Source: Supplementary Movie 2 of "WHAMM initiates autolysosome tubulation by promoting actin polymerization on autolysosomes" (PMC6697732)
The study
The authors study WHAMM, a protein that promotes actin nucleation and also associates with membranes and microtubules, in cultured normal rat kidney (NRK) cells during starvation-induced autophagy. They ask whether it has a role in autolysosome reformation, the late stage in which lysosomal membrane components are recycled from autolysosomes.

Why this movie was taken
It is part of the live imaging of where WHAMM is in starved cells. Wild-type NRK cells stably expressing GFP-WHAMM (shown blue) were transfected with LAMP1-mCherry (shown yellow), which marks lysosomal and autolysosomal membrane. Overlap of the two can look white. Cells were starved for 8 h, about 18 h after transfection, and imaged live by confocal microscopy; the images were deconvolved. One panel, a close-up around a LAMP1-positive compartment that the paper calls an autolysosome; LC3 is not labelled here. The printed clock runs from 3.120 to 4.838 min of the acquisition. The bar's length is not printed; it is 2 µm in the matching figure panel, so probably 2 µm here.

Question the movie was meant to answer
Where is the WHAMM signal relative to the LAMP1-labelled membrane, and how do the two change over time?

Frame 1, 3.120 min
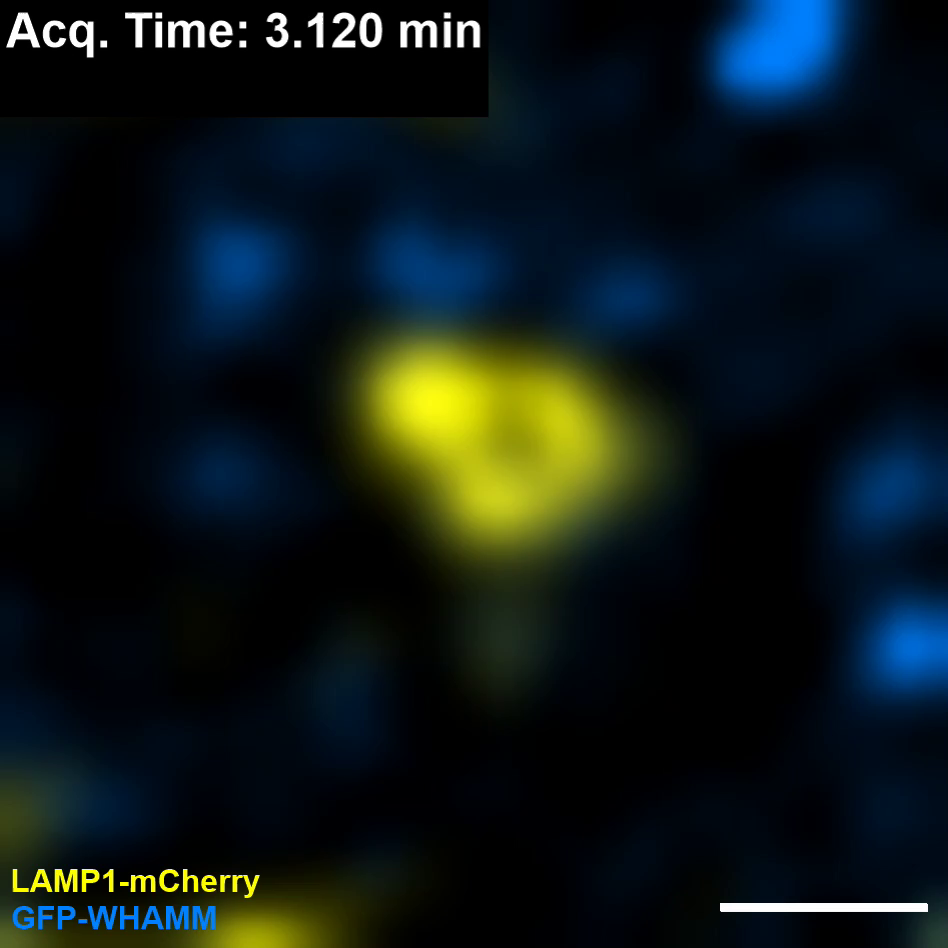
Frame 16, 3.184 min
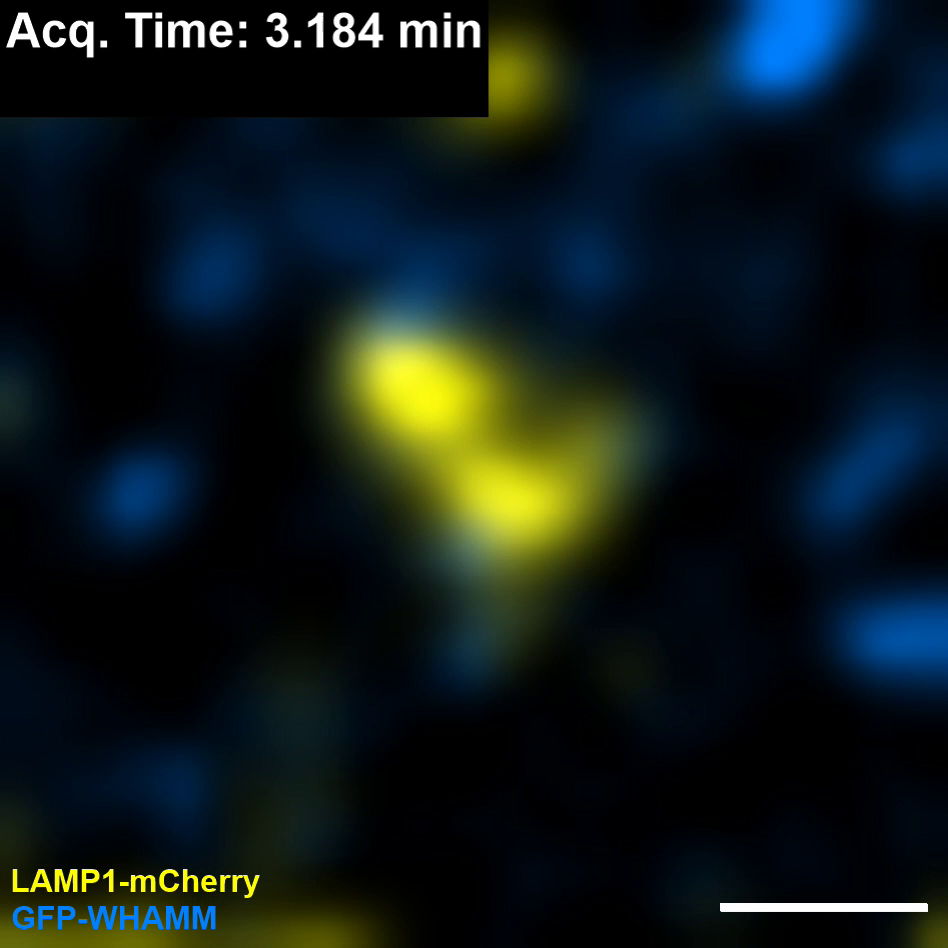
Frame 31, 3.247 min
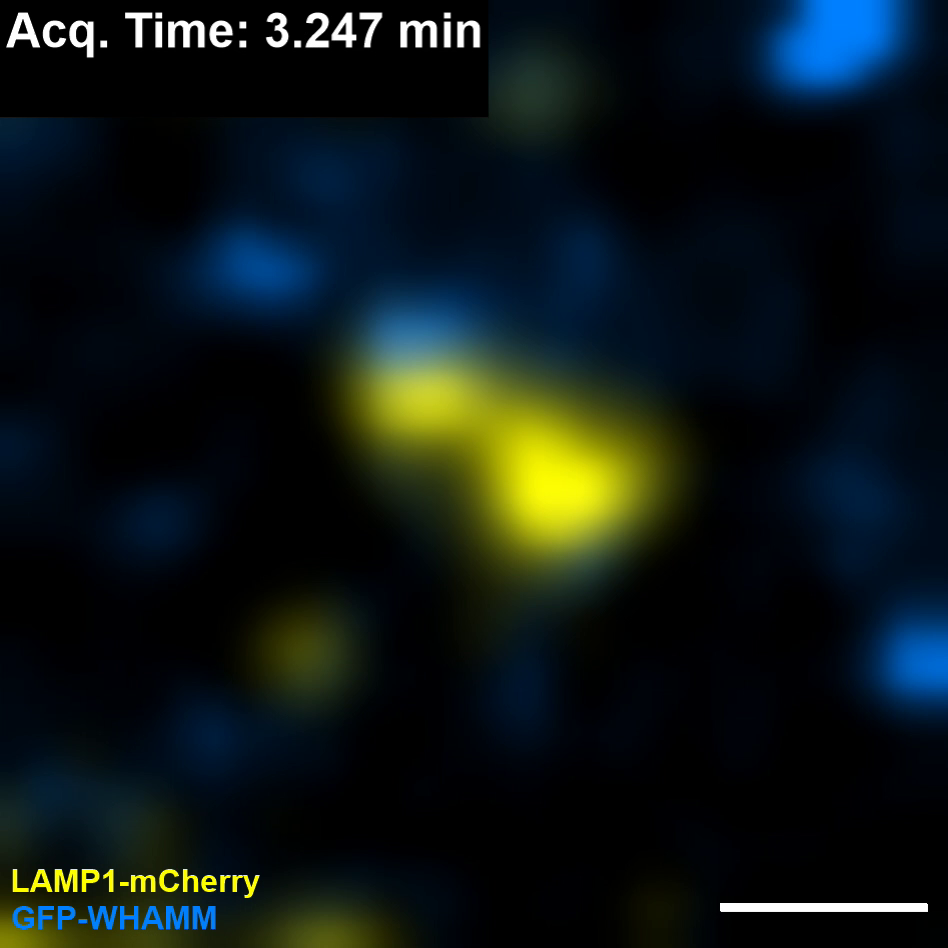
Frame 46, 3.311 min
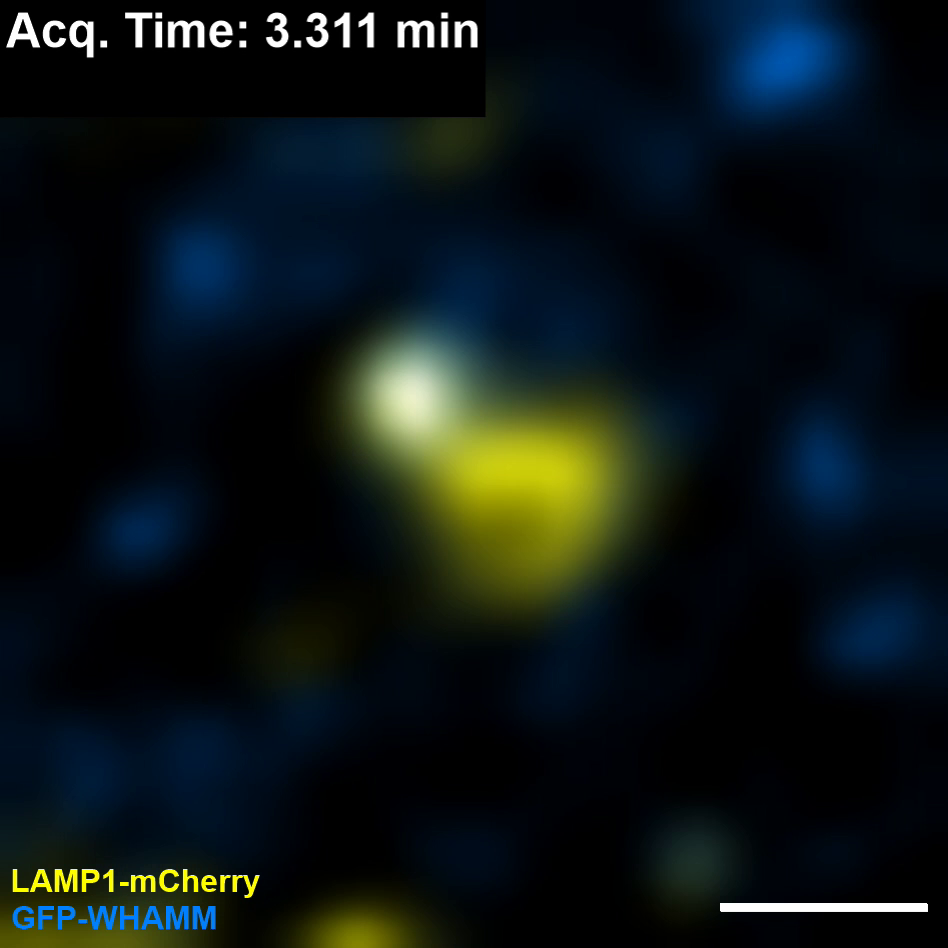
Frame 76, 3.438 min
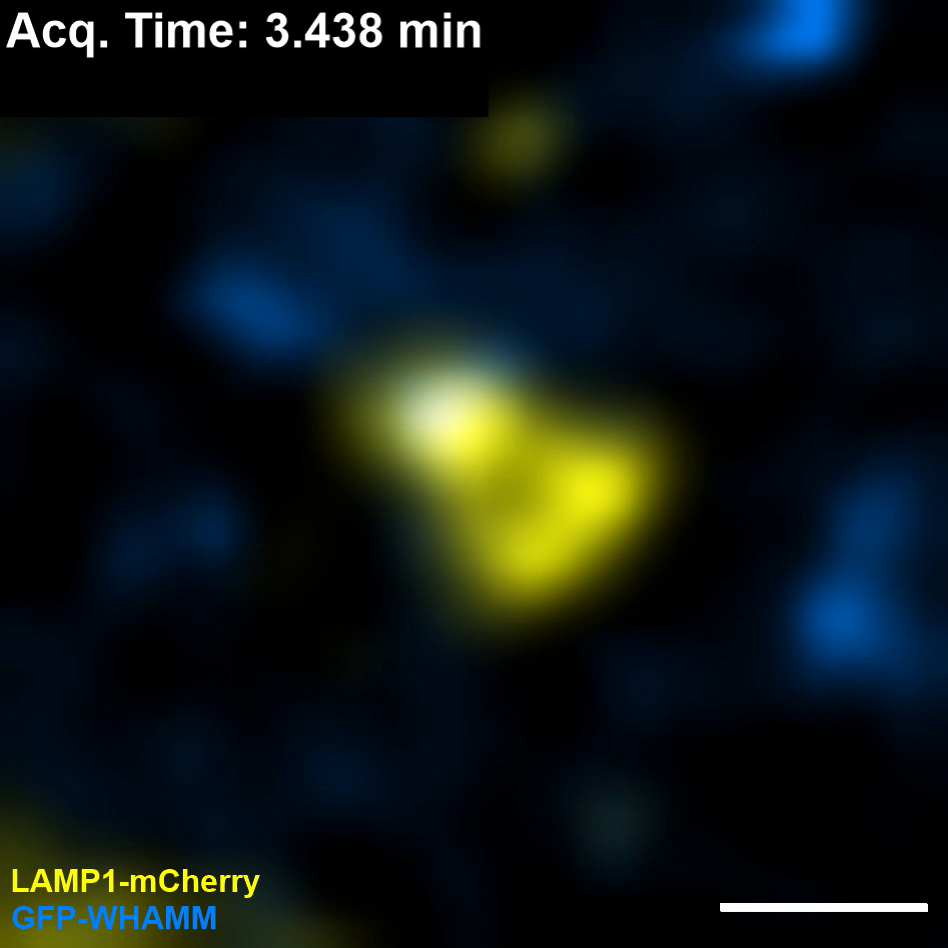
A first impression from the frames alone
A long-lived WHAMM punctum waits beyond the bud tip, then appears to be taken in just before WHAMM brightens. Seen: in nearly every exposure from 3.120 to 3.883 min, a WHAMM punctum without visible LAMP1 lies within a small zone beyond the budding pole, roughly in line with the bud. At 3.692 the LAMP1 finger points at it. At 3.820 the LAMP1 taper reaches an elongated WHAMM signal there. At 3.947–4.074 WHAMM lies on or beside the LAMP1 knob, and no separate punctum remains in the old zone. By 4.138 the knob has almost no WHAMM and one much brighter patch sits at the body's edge. The notes treat the capture as one late event and leave the later brightening unexplained. Inference: a pre-existing WHAMM carrier may be an external attachment site that the bud reaches, and its WHAMM may then move inward to the base. That would be delivery of a WHAMM-bearing membrane rather than recruitment from cytosol. Identity between exposures about 4 s apart is assumed, and several similar puncta are nearby.

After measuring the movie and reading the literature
Two WHAMM spots may merge on an autolysosome
In one autolysosome, a spot of the actin-promoting protein WHAMM stayed nearby for about 50 seconds, met the growing bud, and vanished as a separate spot just as the WHAMM patch on the bud doubled, which looks like a merger but could also be chance overlap.

What is missing comes first. Whether WHAMM is delivered needs a marked outer spot and fast 3D imaging, which cannot be done on these files. The test that could be run, comparing merge-like events in forward and reversed time across the whole cell, was neutral: 176 vs 149 in all, 83 vs 85 beside LAMP1. So the claim here covers 1 event on 1 autolysosome.

The observation itself holds. The movie has 28 real exposures and is a crop of Movie 1. In 13 of 13 exposures from 3.120 to 3.883 min a LAMP1-free WHAMM spot lies 0.45-0.95 bar lengths beyond the LAMP1 edge. Its zone is occupied in 14 of 14 exposures before the change and 0 of 14 after, against 4% for random nearby zones. From 3.947 the bud's LAMP1 overlaps the spot.

The reader's account needs an addition. A second WHAMM patch sat on the bud from early on. The two approach to 0.51 bar at 4.074; one exposure later a single patch has a flux of 1384, against 1349 for the pair. In Movie 1's pixels, the same recording, it is 2608 against 2574. The patch lies between the old positions along x, so 'inward to the base' is too simple.

I favour two foci coming together (about 0.5). Against it, single-step flux noise is about 24%, later dips bring the patch back to pre-merger levels, and a third spot with flux like the lost one lies nearby at 4.138 (579; counting it, the total goes from 1671 to 1963). Chance overlap in depth, or recruitment while the outer spot moves off, remain open.

The wider interpretation is not established. Nothing identifies the outer spot as membrane, carrier or attachment site. LAMP1-free spots that become LAMP1-positive do not clearly outnumber the reverse (29 vs 22), and free spots are not clearly enriched beside LAMP1. Cause, mechanism and any role in tubulation are untested.

Fig. 4b, and its earlier version Fig. R4b, print part of this sequence, but the arrows and the text I read address only the neck patch. The nearest known result I opened is coalescence of WASH domains on endosomes when actin is removed; JMY vesicles also merge in rare cases. What is left as new is one possible case for WHAMM at an autolysosome bud. Movie 2's scale bar may also be nearer 1 than 2 um.

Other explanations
1. Cytosolic recruitment of WHAMM to PI(4,5)P2 at P while T moves off. For: the paper's binding data and a spot of T-like flux nearby at 4.138. Against: T to that spot is about 0.6 bar, twice its largest earlier step, and a closer source, the spot at (429,301), is only about 0.23 bar away, though it would have to brighten from 322 to 579. About 0.2.
2. Axial movement or overlap: foci at different depths line up, or a brighter focus rotates into the plane. For: later dips of the patch and the time-symmetric field-wide counts, which is what reversible approach and focus change predict. Against: the bright state holds in most exposures to 4.837 and in Movie 1 to about 5.7 min. About 0.25.
3. Crowding as the reason such a sequence looks special. LAMP1-free spots becoming LAMP1-positive: 29 vs 22 reversed. Off-LAMP1 spots near LAMP1 edges: 0.382 vs 0.350+/-0.036 in shifted controls, no clear enrichment. This does not explain the event but removes support for a general rule.
4. Display, deconvolution or splice artefact. The event is in Movies 1 and 2 and Fig. 4b, and mean WHAMM signal is 17.4 at both 4.074 and 4.138. About 0.05; all three are one deconvolved recording.

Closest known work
PMC3380866 (opened), nearest: WASH, a related actin promoter, forms several domains on enlarged endosomes that coalesce live when actin is depolymerised. Same: patches of an actin promoter merging on an endolysosomal membrane. Differs: WASH, all domains already on the endosome, drug-induced.
PMC6314544 (opened): in rare cases motile JMY/LC3 vesicles migrate to and merge with stationary JMY/STRAP vesicles. Same: a relative of WHAMM on a vesicle merging with another. Differs: no LAMP1 autolysosome, no bud.
PMC6697732 (opened; source): prints the same event and names only the neck position.
PMC11498936 (abstract only): actin-dependent fusion modes of late endosomes and lysosomes; no WHAMM.
PMC11245118 (abstract only): INF2 actin at ER contacts before lysosome fission; different protein.
Kast 2015 (WHAMM on early autophagosomal membranes): known only through citation in PMC6314544; not found in search 36.
LEFT AS NEW: one possible case of an initially LAMP1-free WHAMM focus joining a WHAMM patch at an autolysosome bud.

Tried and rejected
(1) A strict track-transition detector gave 5 gains vs 8 losses but missed this event; loosened until it found it, 29 vs 22. (2) Merge detectors that missed this event gave 301 vs 293 and 31 vs 25, beside LAMP1 17 vs 16. A looser one that finds it gave 176 vs 149, beside LAMP1 83 vs 85; the loosest gave 395 vs 346, 210 vs 197. Counts overlap, since one event can score at adjacent exposures, so the small forward excess was not tested for significance. (3) A running-zone persistence test stopped after 5 exposures for our spot, while 11-13% of other spots lasted 14; persistence rests on the fixed zone and hand links. (4) Edge proximity with on-LAMP1 spots included showed no excess (0.353 vs 0.359+/-0.015); redone without them. On-LAMP1 spots themselves are enriched (0.190 vs 0.069), as the paper says. (5) Quadrant WHAMM totals (1916-3778) are too noisy to test conservation. (6) Fluxes of T and P are uncorrelated (r=0.10), so no gradual transfer is seen before the step. (7) The bright spot at top right leaves the crop and could not serve as a flux standard. (8) A check returned no output; rerun as a check.

